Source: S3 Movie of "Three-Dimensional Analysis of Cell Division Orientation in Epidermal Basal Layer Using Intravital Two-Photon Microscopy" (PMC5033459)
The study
The authors image the skin of living, anaesthetised adult hairless albino mice (R26H2BEGFP hairless, males, 8–12 weeks) without surgery, and compare epidermal structure and basal cell division in dorsal, ear, hind paw and tail skin.

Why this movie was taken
It follows one dividing basal cell in hind paw epidermis, untreated. Green is histone H2B-EGFP, which labels the nuclei and chromosomes of all cells; plasma membranes are not labelled. Magenta is evidently the second harmonic signal from collagen fibres in the dermis, used to locate the border under the basal layer. Left: x-y sections at three depths from the skin surface (z = 34, 37 and 40 µm, top to bottom; larger z is deeper), scale bar 5 µm. Right: 3D reconstruction, skin surface at the top, depth scale 0–60 µm; red arrows mark the dividing cell. Two-photon imaging, 1 µm z-steps, one stack every 3 min; clock 0 to 60 min.

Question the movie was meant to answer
How do the chromosomes of this cell move during division, and how is the division oriented relative to the basement membrane?

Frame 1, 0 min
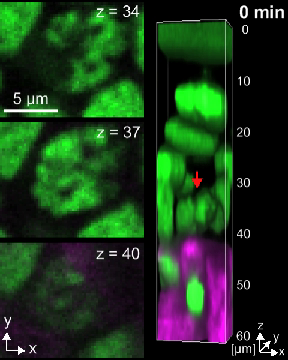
The epidermis of the paw renews itself from its basal layer, where keratinocytes attached to the basement membrane divide and supply cells that move outward, flatten and are shed. The reconstruction shows this order: a diffuse surface band, probably cornified layer, then horizontally flattened suprabasal nuclei, then upright, crowded basal nuclei, and below about 40 µm the collagen of the dermis with a few embedded nuclei, perhaps fibroblasts. The basement membrane itself is unlabelled, so the collagen border stands in for it.

Division orientation matters because a spindle parallel to that border tends to leave both daughters in the basal layer, whereas a perpendicular one can place a daughter above it. H2B-EGFP reports only the chromosomes, so the spindle axis must be inferred from the metaphase plate and the direction of chromatid separation.

The marked cell is already in mitosis, probably prometaphase. Its chromatin forms thick strands and clumps with an irregular outline, broken by dark gaps that open to the cytoplasm, while neighbouring nuclei remain evenly filled, as in interphase. In the study's dorsal skin, by contrast, a prophase nucleus keeps a smooth, round outline until its chromosomes abruptly scatter, so the envelope here has probably gone; without an envelope marker, late prophase is not excluded. The chromosomes occupy roughly 32–40 µm, just above the collagen, and lie mostly to one side at 34 µm and more to the opposite side at 37 µm. They may therefore form a loose, tilted sheet around a young spindle, but it is not yet a compact plate from which an axis can be read.

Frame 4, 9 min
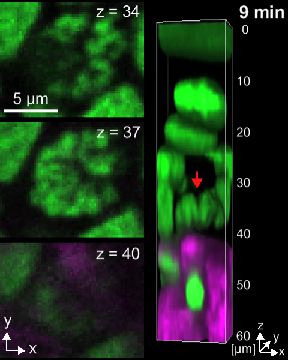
The marked cell is probably in prometaphase, its spindle beginning to gather chromosomes that are not yet aligned. In nine minutes the clumps have resolved into narrower, curved strands with clearer gaps, and the mass looks ridged in the reconstruction, though poor axial resolution exaggerates the upright ridges. Chromatin at 34 µm falls by about a quarter. The collagen border and the dermal and suprabasal nuclei shift outward by roughly half a micrometre over the same time, which should bring more of the chromosome mass into that section, not less, so the shallowest chromosomes have probably been drawn inward toward the rest. In mitotic cells generally, kinetochores captured by microtubules are moved toward the spindle's middle in this way.

The chromosomes keep their lopsided arrangement, shallower on one side of the cell and deeper on the other, so the loose sheet remains tilted. Their outline stays open and irregular, which argues against chromatin still held against an intact, rounded envelope, although no envelope marker settles this.

The fading at the deepest level is not evidence of lifting from the basement membrane, because the whole tissue shifts outward. A division axis is still not readable with confidence.

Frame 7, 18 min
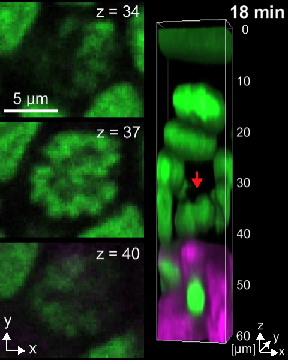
The marked cell has probably drawn its chromosomes into a tilted plate, in late prometaphase or metaphase. The chromosomes stayed as discrete curved strands until about 15 min. By 18 min they form a more continuous, scalloped ring at 37 µm, with arms projecting outward and some chromatin crossing the dimmer interior, and the separate ridges have merged into a more compact mass. A plate seen nearly face-on looks like this, with arms pointing away from a centre occupied by spindle fibres; earlier in mitosis, cultured cells form a similar rosette (PMC5832872), so full alignment is uncertain.

The chromatin has largely left the shallow section except along one side, and shows slightly more at 40 µm, chiefly toward the other side. The collagen border and the suprabasal and dermal nuclei have moved about 1 µm deeper since 9 min, and that drift explains much of the exchange between levels. Drift cannot explain why chromatin is shallow on one side and deep on the other, an arrangement present since the start.

The plate is therefore probably inclined to the collagen border, with its shallow edge on one side. Because chromatids separate at right angles to the plate, this predicts an oblique division, unless the spindle rotates first.

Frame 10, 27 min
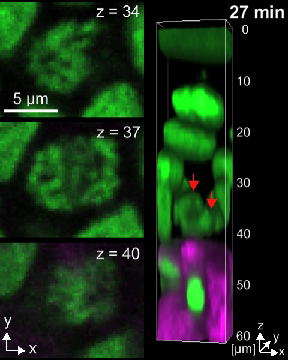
The marked cell has probably entered anaphase, with its sister chromatids separating along an axis oblique to the basement membrane. At 21 min chromatin at 34 µm is still faint patches, brighter on the plate's shallow side. By 24 min chromatin has gained at both 34 and 40 µm while thinning at 37 µm, so separation probably began between 21 and 24 min. By 27 min the outer set forms a perforated disc at 34 µm, shifted to one side, while chromatin at 40 µm strengthens toward the opposite side. The 37 µm section apparently cuts both sets, leaving a dim centre between them, and the reconstruction shows two lobes, each arrowed. Neighbouring nuclei and the collagen border move less than about half a micrometre, and no drift can send chromatin outward and inward at once.

The direction agrees with the tilted plate: the outer set heads toward the side opposite the plate's shallow edge, as expected if the sets leave at right angles to it. The spindle therefore probably did not rotate much beforehand. Chromosome spreading remains an alternative until a clear gap opens.

In anaphase generally, separase cleaves cohesin, then kinetochore fibres shorten and the spindle elongates. Here the outer set is moving outward and sideways, but a tilted axis does not yet tell us whether that daughter will leave the basal layer.

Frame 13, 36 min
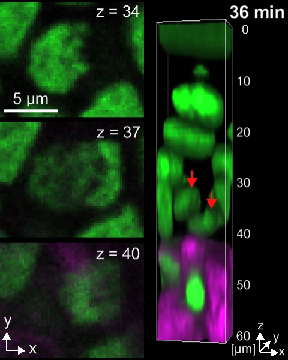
The marked cell has completed chromatid separation and is probably in late anaphase or early telophase. The reconstruction now shows two chromatin masses with a dark cleft between them, so I drop chromosome spreading as an alternative to anaphase. The outer set has contracted into a denser disc at 34 µm, its earlier holes largely filled. Late-anaphase chromosomes in other cells bundle and shorten like this, which helps one nucleus form per daughter. Short projections on the edge facing the sister set are probably chromosome arms trailing behind their centromeres.

The inner set lies just above the collagen at 40 µm and rises to a crescent at 37 µm on its far side, so it is tilted or cupped. The sets are offset by a few micrometres both laterally and in depth, giving an oblique axis. The outer set's brief return at 37 µm at 33 min accompanied a small tissue shift. Cytokinesis and basement-membrane contact remain invisible without a membrane label.

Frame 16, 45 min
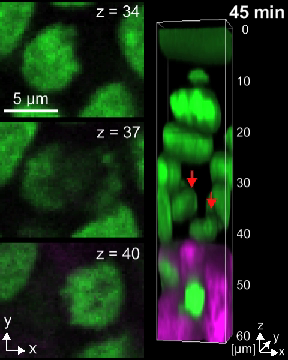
The two daughters are probably in telophase, with their chromosome sets moving from anaphase plates toward compact nuclei. The outer set is more evenly filled and smoother in outline at 34 µm, and has moved about half a micrometre sideways, away from its sister. The inner set's crescent at 37 µm fades to a spot, while at 40 µm it fills into a rounder disc just above the collagen.

Suprabasal and dermal nuclei and the collagen border also sit about 1 µm deeper than at 36 min, and that drift explains much of this change: as it predicts, the outer set's rim at 37 µm brightens while the inner crescent dims. Comparing 33 with 42 min, when the collagen lies at the same depth, the crescent still weakens by about a quarter, so the inner set has probably also levelled or compacted a little.

The centres lie about 4 µm apart laterally and about 5 µm in depth, so the division is oblique, roughly 45–50°. The sets are about 1 µm farther apart than at 36 min, which fits continued spindle elongation. A neighbouring basal nucleus now extends about 1 µm farther into the space above the inner set, perhaps as neighbours reoccupy room left by the dividing cell, though drift may contribute. Both sets keep notched edges facing each other and show no sustained enlargement, so decondensation is at most beginning. Dark spots in the inner set could be chromosome gaps or early nucleoli.

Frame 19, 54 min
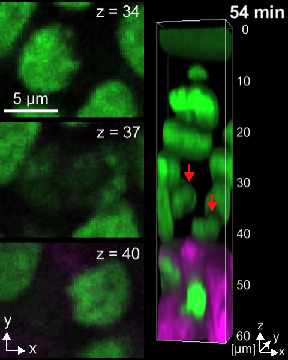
The daughters are probably still in telophase, and their nuclei continue to draw apart slowly along the same oblique axis. The outer set shifts slightly away from its sister at 34 µm and the inner set moves the opposite way at 40 µm, so their lateral offset in the sections grows from about 4 to nearly 5 µm. The reconstruction shows smaller gains, of a quarter micrometre or so, both sideways and in depth. Neighbouring nuclei at these two levels shift a little in the same opposing directions, so tissue shear explains part of the sideways change, and late spindle elongation or daughter cell respreading could supply the rest.

The inner crescent at 37 µm brightens again at 48 min, when the tissue moves outward, which shows how strongly drift alters these fixed sections. The outer set's rim at 37 µm fades to about half its strength at 39 min, although the collagen border lies at the same depth at both times and the dermal nucleus has not moved outward. Drift therefore does not fully explain this loss; the outer set has probably compacted or moved slightly outward relative to the collagen.

Neither set clearly enlarges, both keep notched inner edges, and the inner set's dark gaps are only slightly less distinct, so decondensation is uncertain. The division stays oblique, near 45–50°. The outer nucleus still lies among the upright basal nuclei, so this movie gives no sign yet that its cell has left the basal layer.

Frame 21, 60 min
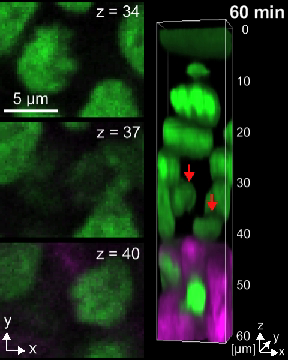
The daughters are probably in late telophase, with nuclei perhaps re-forming but not yet grown to interphase size about 36–39 minutes after separation began. The inner set's section is rounder at 40 µm and its gaps look softer, which would fit chromosomes decondensing inside a new envelope, but its signal is also dimmer, so the softening is weak evidence. The outer set instead shows a deeper notch on the side facing its sister and a slightly smaller section at 34 µm. Dermal and suprabasal nuclei and the collagen border shift outward by half a micrometre or less since 54 min, so fixed sections cut each set slightly deeper. That small drift, with the outer set's own outward position, could expose more of its indented inner face.

The nuclei stay about 5 µm apart both laterally and in depth, some 7 µm in all, so the oblique axis, roughly 45–50°, set at anaphase persists to the end. This is notable because in embryonic mouse epidermis oblique anaphases turn planar or perpendicular within an hour, mostly in the first 30 minutes (PMC6959978). This adult cell shows no such turn so far, though a later one could be missed.

The inner nucleus lies just above the collagen, the outer one still among basal nuclei. Without a membrane label or longer follow-up, whether the outer daughter keeps basement-membrane contact or moves up to differentiate remains open.

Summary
Paw epidermis renews itself from basal keratinocytes, whose daughters either stay on the basement membrane or move outward to differentiate. H2B-EGFP shows one such cell taking its chromosomes through mitosis just above the dermal collagen. At 0 min its chromosomes are already condensed and irregularly spread, probably in prometaphase, and lie shallower on one side of the cell than on the other. By 9 min they are distinct curved strands, and the shallowest have begun to move inward. By 18 min they form a scalloped ring at 37 µm, probably a late-prometaphase or metaphase plate, tilted and seen nearly face-on. Between about 21 and 24 min sister chromatids begin to separate, one set moving outward and sideways, the other inward and to the opposite side. A clear cleft divides them by 36 min. By 45 min both sets are compact and rounded, probably in telophase. By 60 min the inner set is rounder, but neither nucleus has clearly enlarged, so decondensation is uncertain. The spindle, envelope and cytokinesis, inferred from other cells, are not labelled.

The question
The movie answers this partly. It shows the chromosome path well: gathering of condensed chromosomes (0–15 min), a ring or tilted plate (18 min), oblique separation (from about 21–24 min), a clear gap (36 min) and compact daughter nuclei (45–60 min). The tilt of the early chromosome mass already foreshadows the separation axis. The division is oblique to the collagen border, roughly 45–50° from 30 to 60 min. The sets move from about 5 to about 7 µm apart along this axis, ending about 5 µm apart both laterally and in depth. The angle is approximate, given coarse axial resolution, tissue shifts of up to about 1 µm and an unlabelled basement membrane. The inner daughter stays just above the collagen, but the outer one's attachment and fate are unknown. One cell cannot show what is typical of paw skin; another hind paw cell in this study divides parallel to the surface.

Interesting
1. The oblique axis persists to the end, and the outer nucleus remains level with upright neighbouring basal nuclei. In embryonic epidermis oblique anaphases turn planar or perpendicular within an hour, mostly in the first 30 minutes (PMC6959978). Adult paw skin may instead tolerate an oblique division, perhaps keeping both daughters within a tall, crowded basal layer. Confidence is moderate for the persistence, low for the fate; a membrane label, α6-integrin reporter and days of lineage tracing, with keratin-10 staining, would test it.

2. The inner chromatid set is tilted or cupped at 36 min, as expected if it keeps the tilt of the plate, then gradually fills a round disc beside the collagen. Tissue drift explains much of the change at 45 min, but some remains when times with the same collagen depth are compared. The set may reorient against the cell's basal cortex, or simply compact. Confidence is moderate that its shape changes, low for the cause. Spindle and membrane reporters with drift-corrected 3D tracking would help.

3. At 60 min the outer nucleus is deeply notched while the inner one is rounder. The daughters may rebuild their nuclei at different rates, or the sections may cut them differently. Confidence is low; a nuclear envelope or import reporter, followed longer in many divisions, would distinguish these.

